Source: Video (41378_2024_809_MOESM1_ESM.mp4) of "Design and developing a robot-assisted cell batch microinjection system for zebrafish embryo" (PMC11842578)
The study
The authors build an automated system to inject zebrafish embryos inside a closed microfluidic chip, using camera-based detection and a glass needle fitted with an optical-fibre force sensor.

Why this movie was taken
It shows the system handling embryos, seen through a microscope camera in visible light. The paper calls each whole embryo a "cell"; embryos are about 1 mm across and usually injected at the 1- to 4-cell stage. By the paper's chip design, the vertical middle channel (1.5 mm inside) carries embryos in fluid, the left channel (0.75 mm) is the holding channel connected to a suction pump, and the right channel contains the injection needle. The green box labelled "cell" is the software's embryo detection; the red dot is most likely its estimate of the needle tip. These are overlays, not stains. Injected material is red-marked in some of the paper's experiments; whether it is here is not stated. No clock or scale bar is visible in the two frames seen; playback speed is not stated.

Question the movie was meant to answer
How do embryos and needle move and interact in the chip, and does an embryo's position or shape change?

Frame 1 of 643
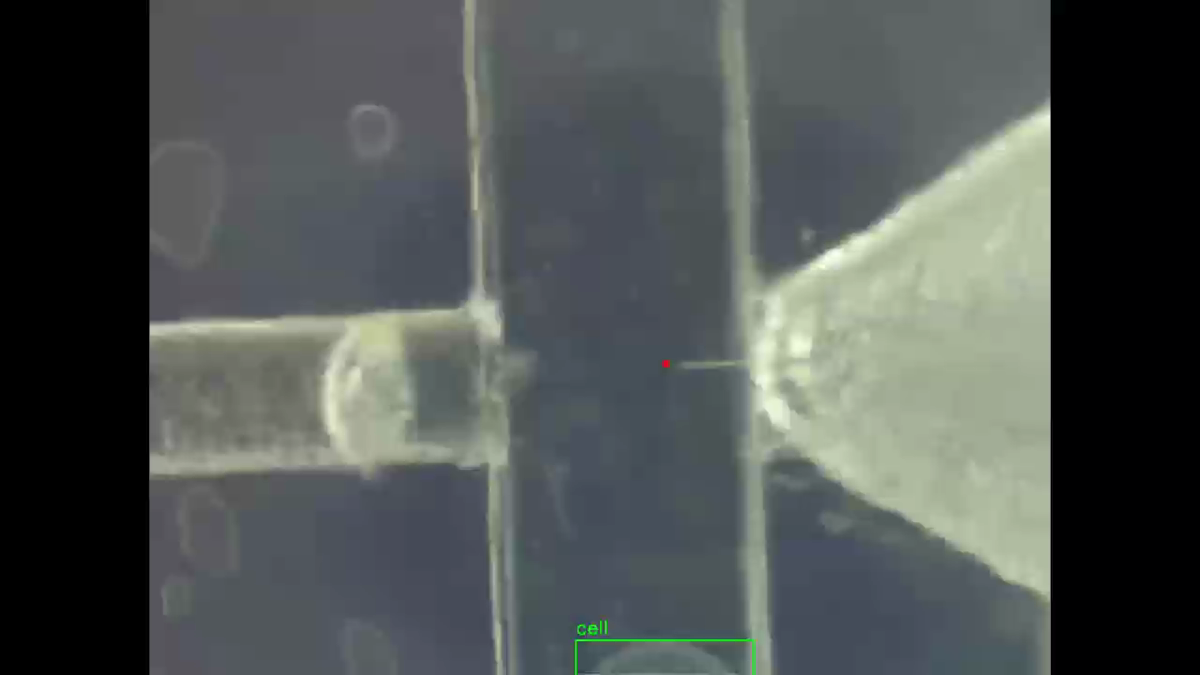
The zebrafish embryo is just entering view in the middle channel, still well short of the needle. Only the leading cap of its rounded outline shows, and it is probably the chorion, the clear protein envelope around the egg. In early zebrafish embryos generally, a fluid-filled perivitelline space separates the chorion from a large yolk cell, capped by a blastodisc that divides into the first blastomeres. Cytoplasmic streaming toward those cells can carry in yolk-injected mRNA or morpholinos, although DNA is reported not to be carried this way [PMC6322765].

The detection box spans roughly 70% of the channel width, about 1.1 mm if the channel is 1.5 mm, which fits an embryo in its chorion. It can therefore travel freely here but should be too wide for the 0.75 mm holding channel, so suction can seat it against that mouth. No embryo occupies the mouth yet, only a small pale tuft on its rim and a thin strand beside the nearby wall, probably debris. The bright rounded body deeper inside is undetected by the software, and is possibly a bubble or meniscus.

The fine needle already projects into the channel opposite the mouth, touching nothing. The test is whether flow and suction can hold the embryo while the needle dents and pierces its elastic chorion. Stage, viability and blastodisc orientation cannot be judged yet.

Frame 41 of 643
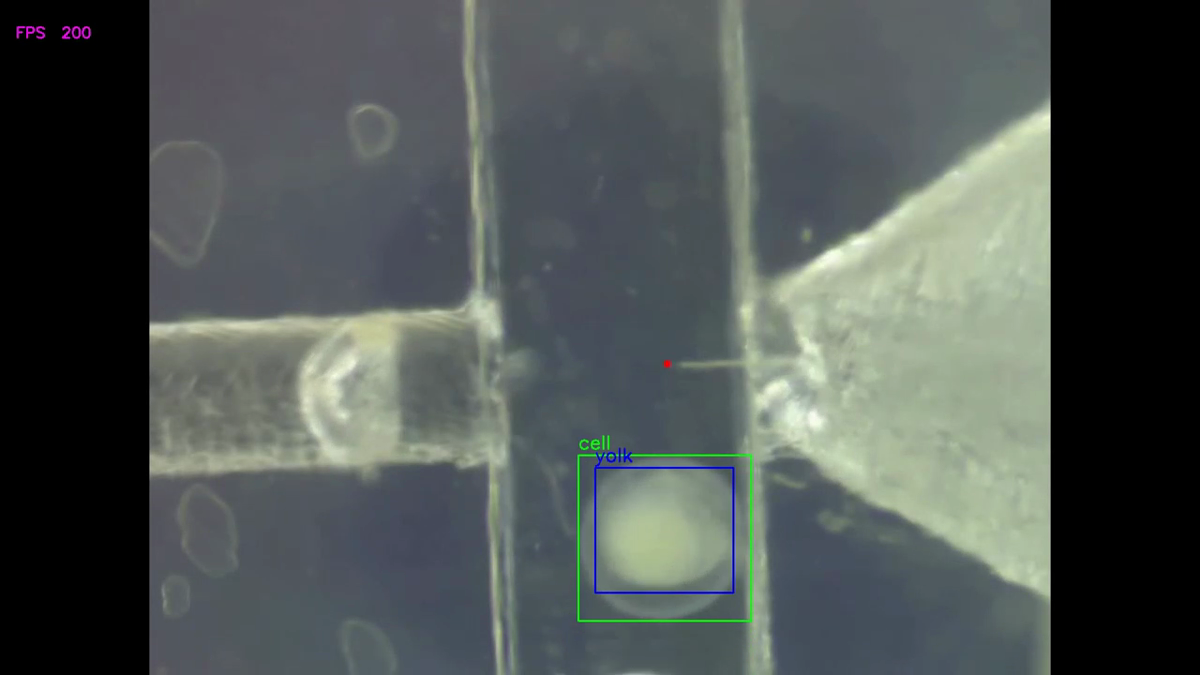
Fluid flow is carrying the zebrafish embryo toward the needle in steps: it enters the channel, nearly pauses, then advances again while still short of the needle's line. The whole embryo confirms the earlier chorion reading, because a clear, round envelope surrounds an opaque inner body across a perivitelline gap. That body is probably dense with light-scattering yolk; a paler region beside it could be blastodisc or early blastomeres, but the stage remains unclear.

The inner body also changes its outline and ends up nearer the leading side of the chorion. Tumbling, or the embryo turning inside its fluid-filled envelope, explains this better than development or compression, since the chorion stays round and the needle has not touched it.

The liquid boundaries in the holding and needle channels both shift away from the middle channel, suggesting that driving pressure also pushes fluid sideways; suction could contribute on the holding side. A faint arc has just appeared upstream, and could be another embryo or a liquid–gas boundary following in the same plug.

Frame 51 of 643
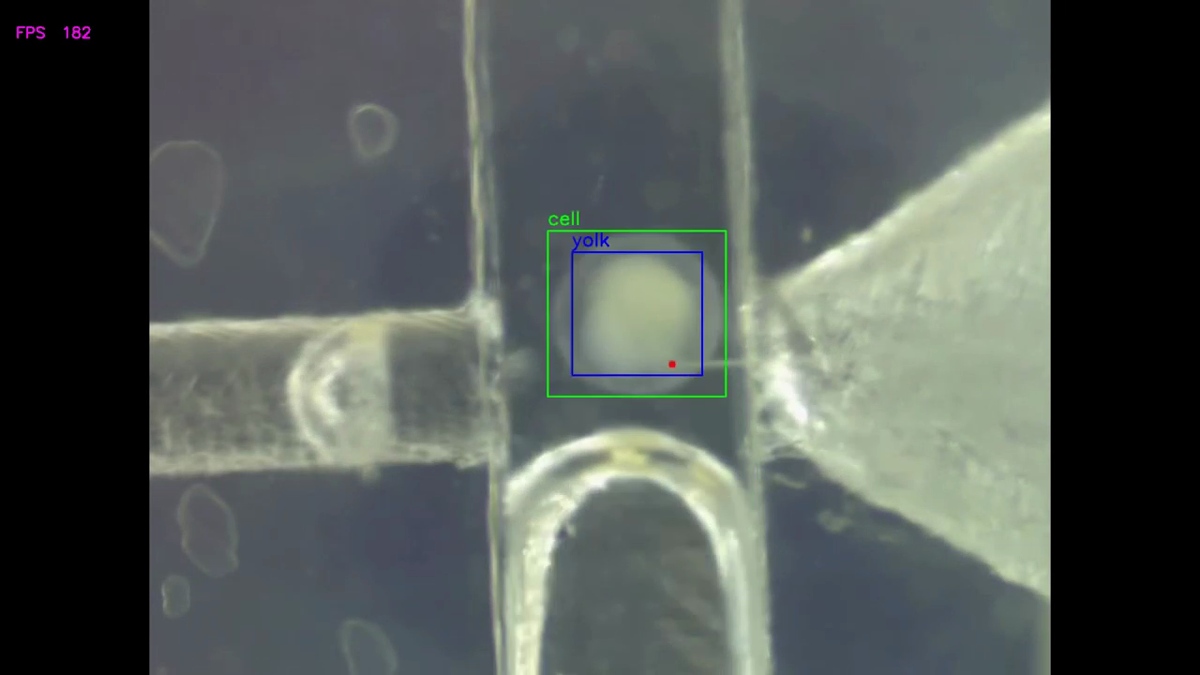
The zebrafish embryo rides its liquid plug past the needle's line, travelling about 1.4 mm at a nearly steady pace, and overshoots the centre of the still-empty holding mouth. The curved front behind it advances at almost the same pace and spans the channel, so the faint arc upstream was the leading meniscus of a bubble, probably air.

Inside the chorion, the paler lobe swings from the needle side of the yolk to the trailing side and then toward the holding side. This turning supports a real polar structure, plausibly blastodisc or early blastomeres, though cleavage stage stays unreadable. The round chorion cannot show whether it turns too.

The needle now overlaps the embryo in projection, yet the chorion shows no clear dent and keeps moving, so this is not evidence of injection. The embryo probably passes at a different depth. Glancing contact could have helped turn it and nudge it toward the holding side, but turning began before the overlap, so flow or wall drag likely contributes.

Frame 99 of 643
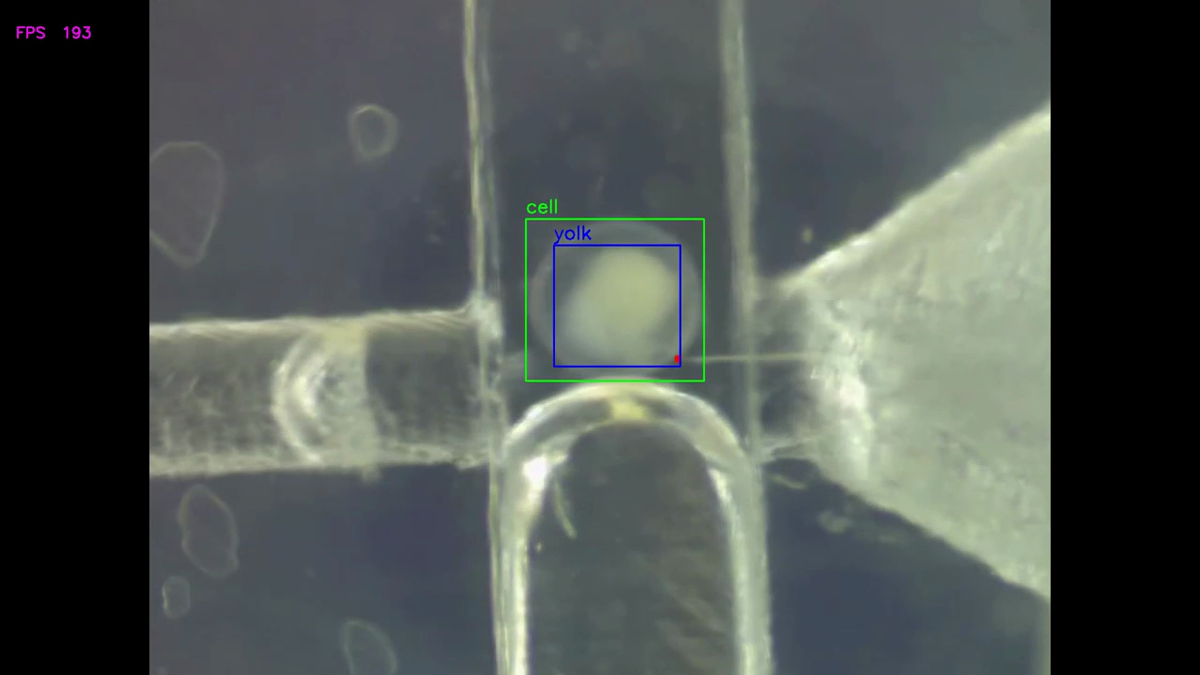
The zebrafish embryo stops being carried along: it drifts about a tenth of a millimetre toward the holding side and slightly farther past the needle's line, then stays almost still halfway through the interval. The bubble behind keeps advancing until its front nearly meets the chorion in projection. Liquid is probably escaping sideways instead of pushing the embryo: the liquid boundary retreats far into the needle channel, mainly late, and slightly deeper into the holding channel. Suction has not seated the embryo.

Inside the chorion, the paler lobe turns a little farther toward the holding side, then stops as the embryo stops. This favours flow or wall drag over active embryonic movement. The lobe now stands out beside the denser yolk, strengthening the blastodisc or early-blastomere reading, though individual cells remain unresolved.

The needle tip now lies near the chorion's edge because the embryo shifted away. The chorion remains round, without visible dent or leakage, supporting passage at another depth or at most a glancing touch.

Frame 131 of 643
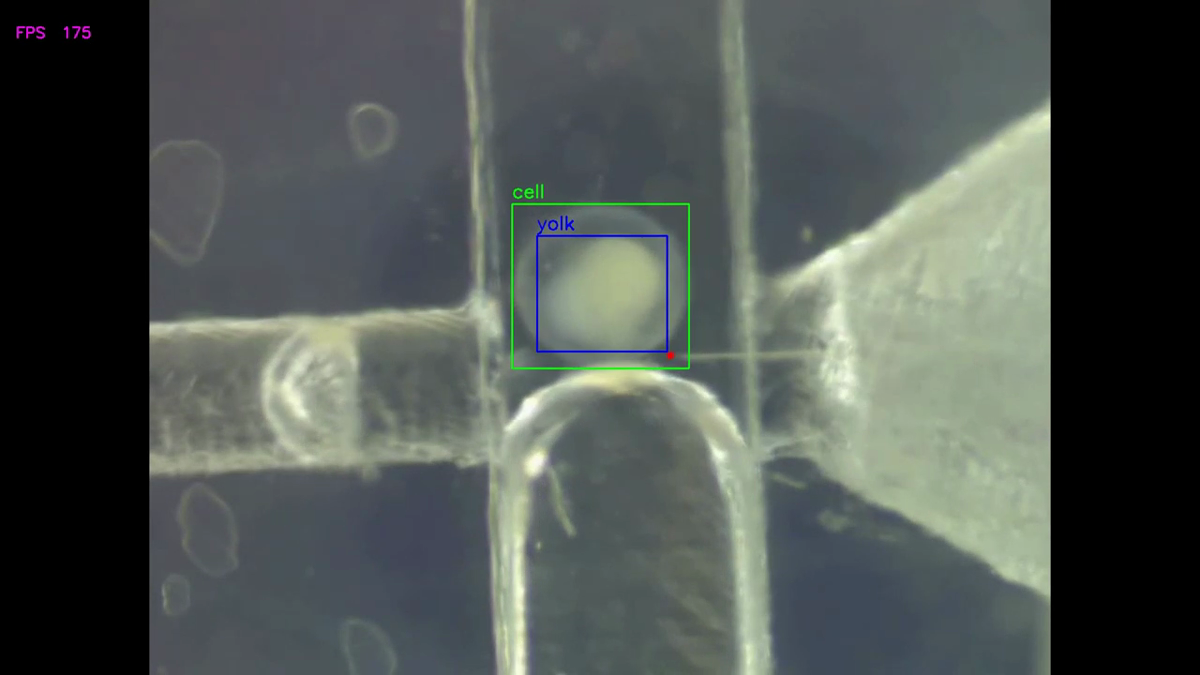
The zebrafish embryo is pushed a little farther, then drawn sideways. Early on, the bubble front and chorion advance together while liquid still penetrates slightly deeper into the needle channel. The forward movement then stalls and the embryo drifts toward the holding side. Meanwhile, the liquid boundary returns toward the middle channel on the needle side and retreats on the holding side, indicating cross-flow, probably driven by suction. The embryo remains unseated, with its centre past the holding mouth, so the pull probably draws it toward the wall beyond the opening.

The paler lobe turns slightly farther toward the holding side during the forward push, then keeps its orientation through the drift, again pointing to passive rotation. Its border with the yolk supports a blastodisc or early blastomeres. The software's "yolk" box encloses both parts, so it does not isolate the yolk cell.

The needle tip now lies just clear of the round, undented chorion, with no sign of injection.

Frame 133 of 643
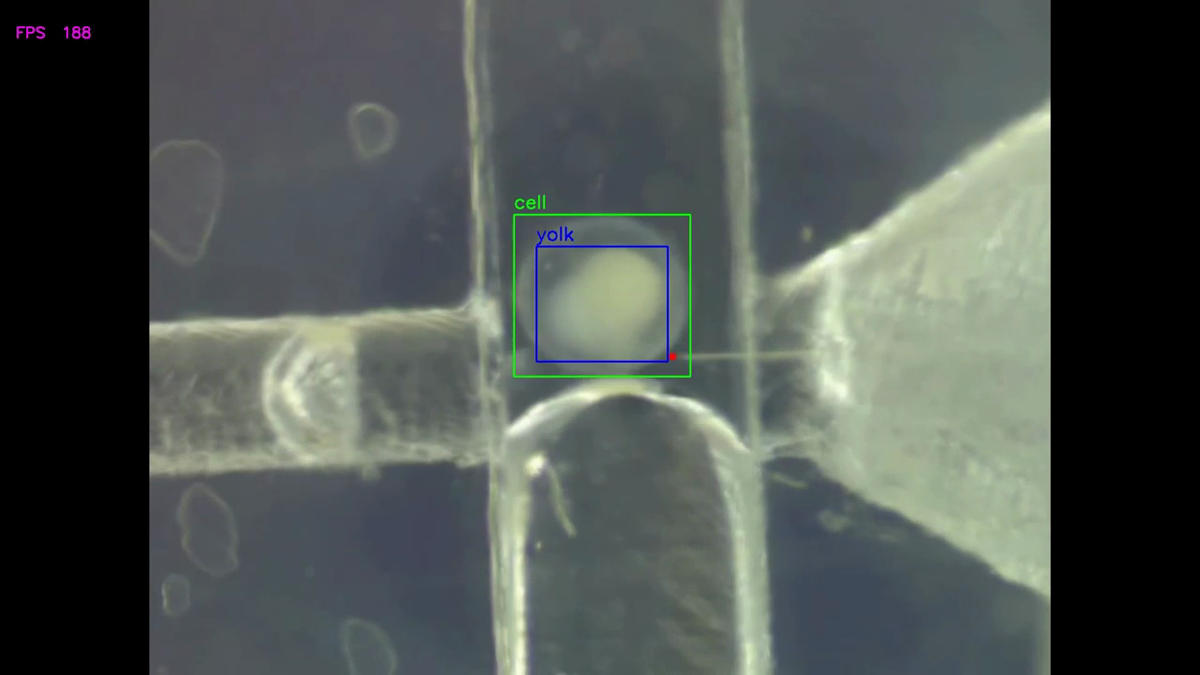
The zebrafish embryo reverses course: in one abrupt step it backs up about 0.06 mm toward the needle's line and the holding mouth it had overshot. The bubble behind it retreats nearly twice as far, opening the gap between its front and the chorion. The liquid boundary on the needle side moves further toward the middle channel, while the one on the holding side stays put. Liquid is therefore probably being drawn back down the middle channel, carrying the embryo with it, rather than pulled in by suction on the holding side. The earlier sideways drift has also stopped. Reversing the drive could be how the system corrects an overshoot, though the cause isn't visible.

The yolk and paler lobe travel with the chorion and keep their orientation, so this short pull barely turns the embryo. The chorion stays round and comes slightly nearer the needle tip, with no dent or sign of injection.

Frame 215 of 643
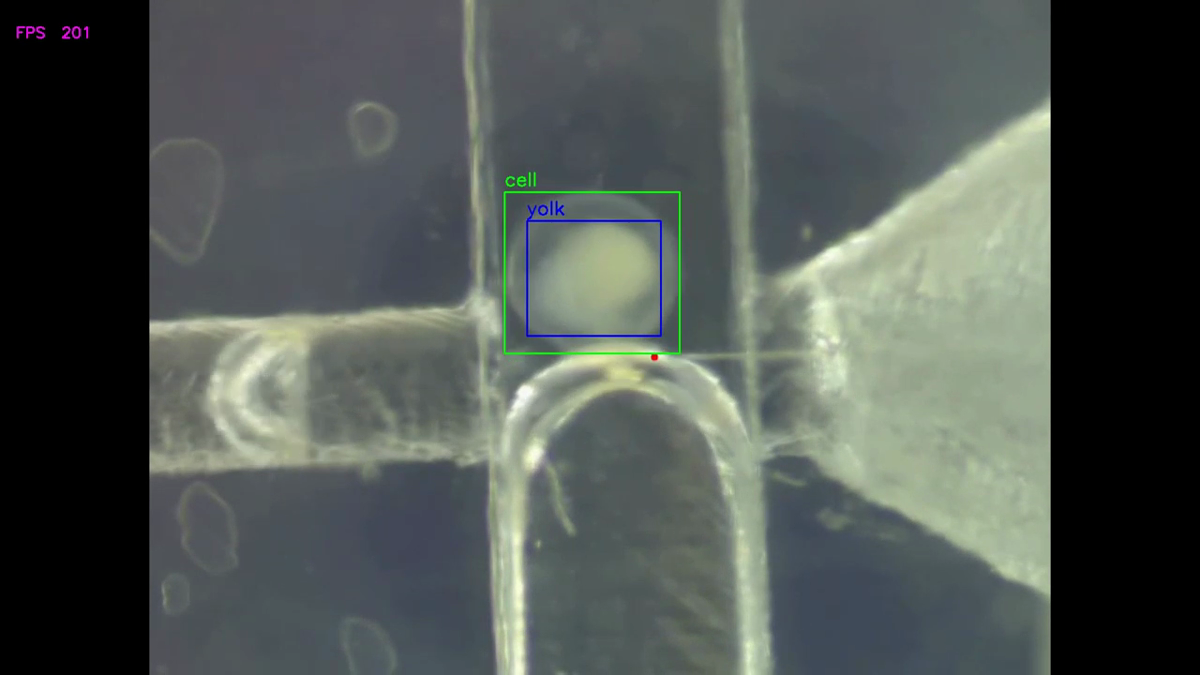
The reversal does not last, and the zebrafish embryo ends farther from the holding mouth than before. At first the embryo follows the retreating bubble another 0.07 mm or so back toward the needle's line, while the bubble front flattens near the channel junction. The bubble then rebounds briefly and creeps forward, and the embryo is eased forward with it by about 0.13 mm across a liquid-filled gap before settling. Only when the bubble front reaches the chorion in projection does the embryo lurch, by slightly under 0.1 mm both past the needle's line and toward the holding side. The net shift is about 0.14 mm along the channel. Liquid withdraws increasingly fast into the holding channel, so suction probably drains the gap and draws the bubble in rather than seating the embryo.

The paler lobe swings toward the trailing side around the retreat, then back toward the holding side with the final push. Turning that reverses with flow strengthens passive rotation over embryonic movement, and gives no sign of cleavage.

The tip marker shifts inward, but the bubble edge now crosses the needle, so true advance is uncertain. The chorion stays round, with no evidence of piercing.

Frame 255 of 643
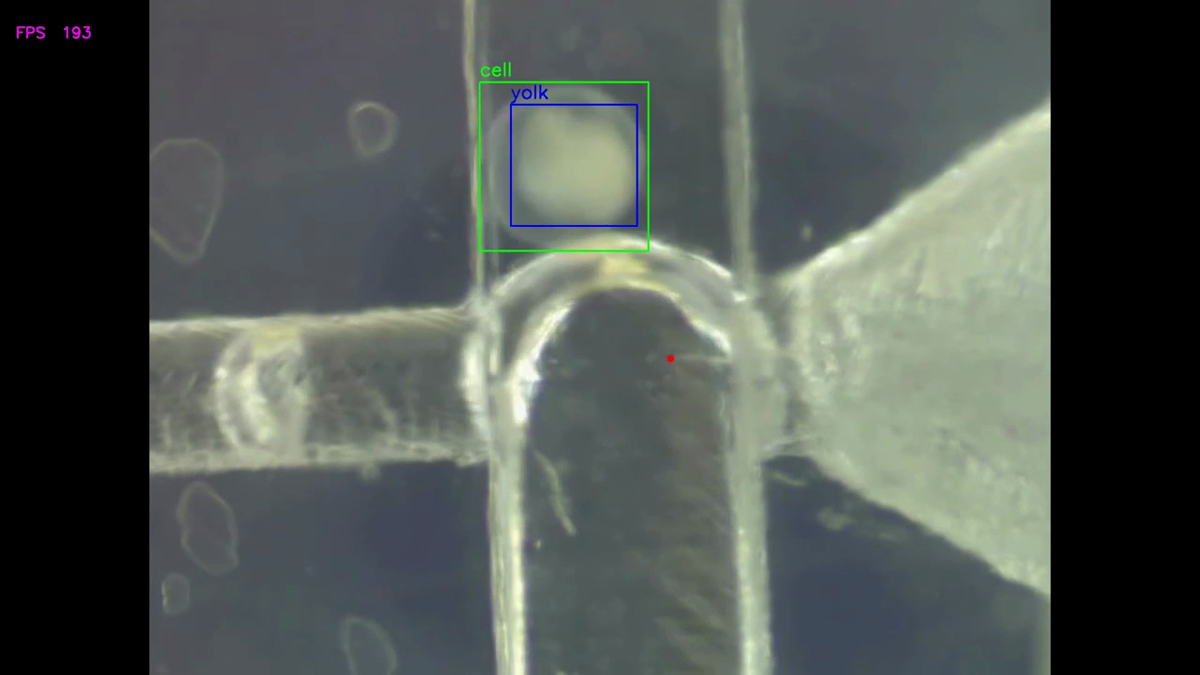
The bubble sweeps the zebrafish embryo away from the injection site. The embryo first drifts toward the holding-side wall, then moves past the needle's line in a quick surge, a brief pause and a steadier run, travelling about 0.6 mm in all. The bubble front advances almost equally, so its displaced liquid is probably carrying the embryo. The liquid boundary deep in the holding channel hardly moves, so most displacement now goes along the middle channel. By the end, the bubble bulges into both side mouths and surrounds the needle tip in projection. If it fills the junction, it would separate the embryo from holding suction.

Inside the chorion, the paler lobe turns until it largely blends with the yolk, leaving a rounder body with a notch on its leading side. Foreshortening as the embryo rolls, probably through wall drag, explains this better than development. The notch could be the lobe–yolk border, but it doesn't establish cleavage. The chorion stays round, and the embryo leaves uninjected as far as visible.

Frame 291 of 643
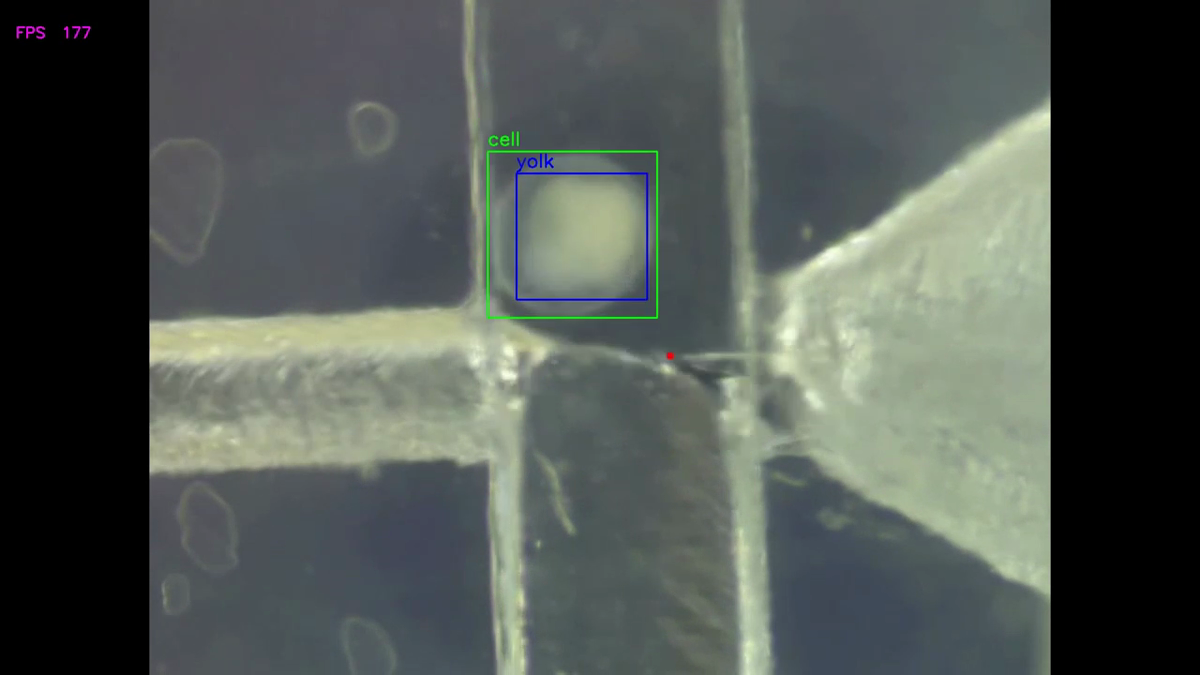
The zebrafish embryo is drawn back about 0.4 mm toward the needle's line, undoing roughly two-thirds of its last sweep, as suction drains the bubble into the holding channel. First the bubble invades the holding mouth and closes on the liquid boundary deeper inside until the plug between them is gone. The last boundary then leaves view. The embryo only creeps and pauses during this phase. Once the channel is probably open to gas, which flows far more easily than liquid, the bubble front collapses toward the junction and the embryo follows fast. As I suspected, suction takes gas instead of seating the embryo, but losing that gas still pulls the embryo back indirectly.

During the fast return the leading-side notch fades and the paler lobe reappears beside the yolk, facing the holding and trailing sides. This supports rolling and foreshortening over development. The chorion stays round and still about 0.2 mm past the needle's line, so no injection is visible.

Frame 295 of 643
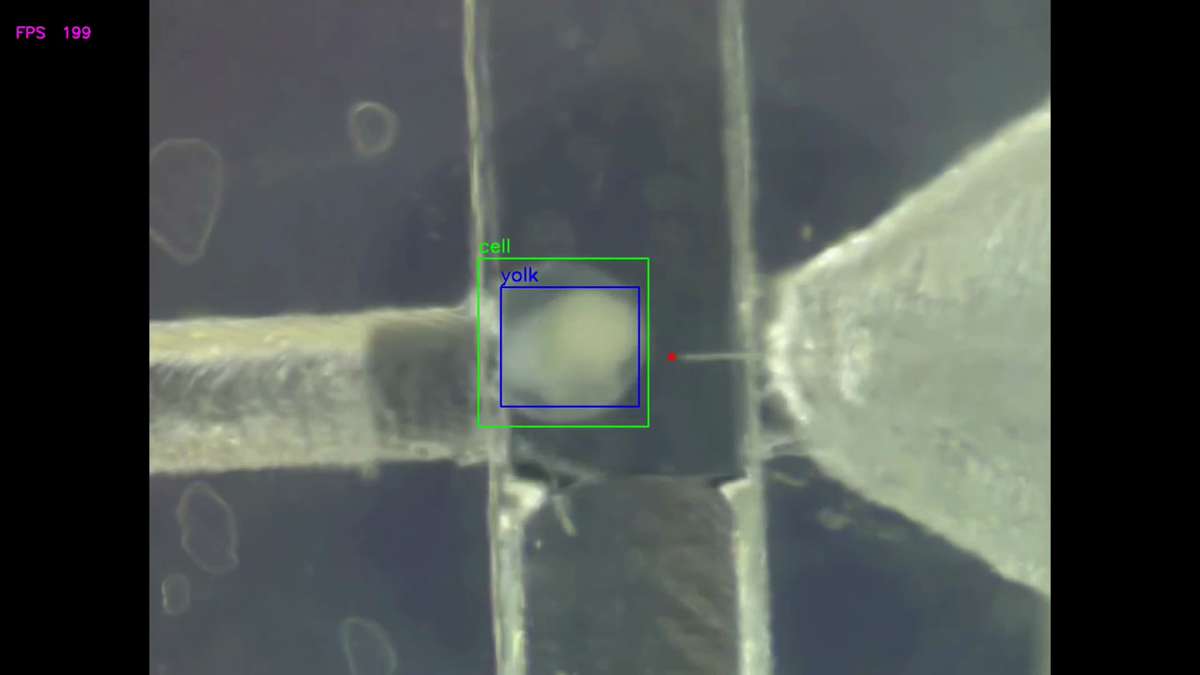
Suction now probably brings the zebrafish embryo to the injection site: it returns about 0.65 mm, moving fast throughout, until its centre lies almost level with the needle and its chorion meets the edge of the holding mouth. The bubble front first tears back past the mouth, then sits just upstream of the junction. Liquid follows it in, filling the junction and entering the holding channel as a plug about 0.65 mm long. Losing the gas therefore probably restored liquid suction on the embryo, although its centre is still off the mouth's centre, so firm seating is unproven.

The paler lobe swings from between the holding and trailing sides to face the holding mouth and separates clearly from the yolk. Its broad cap-like shape strengthens the blastodisc or early-blastomere reading, but cleavage furrows remain unresolved. The yolk now faces the needle, so a straight stroke would probably reach yolk first. In other work, streaming carries yolk-injected mRNA or morpholinos into the cells, whereas DNA is best placed in the cell or at its border with the yolk [PMC6322765]. The chorion remains round, with the tip still about 0.15 mm away.

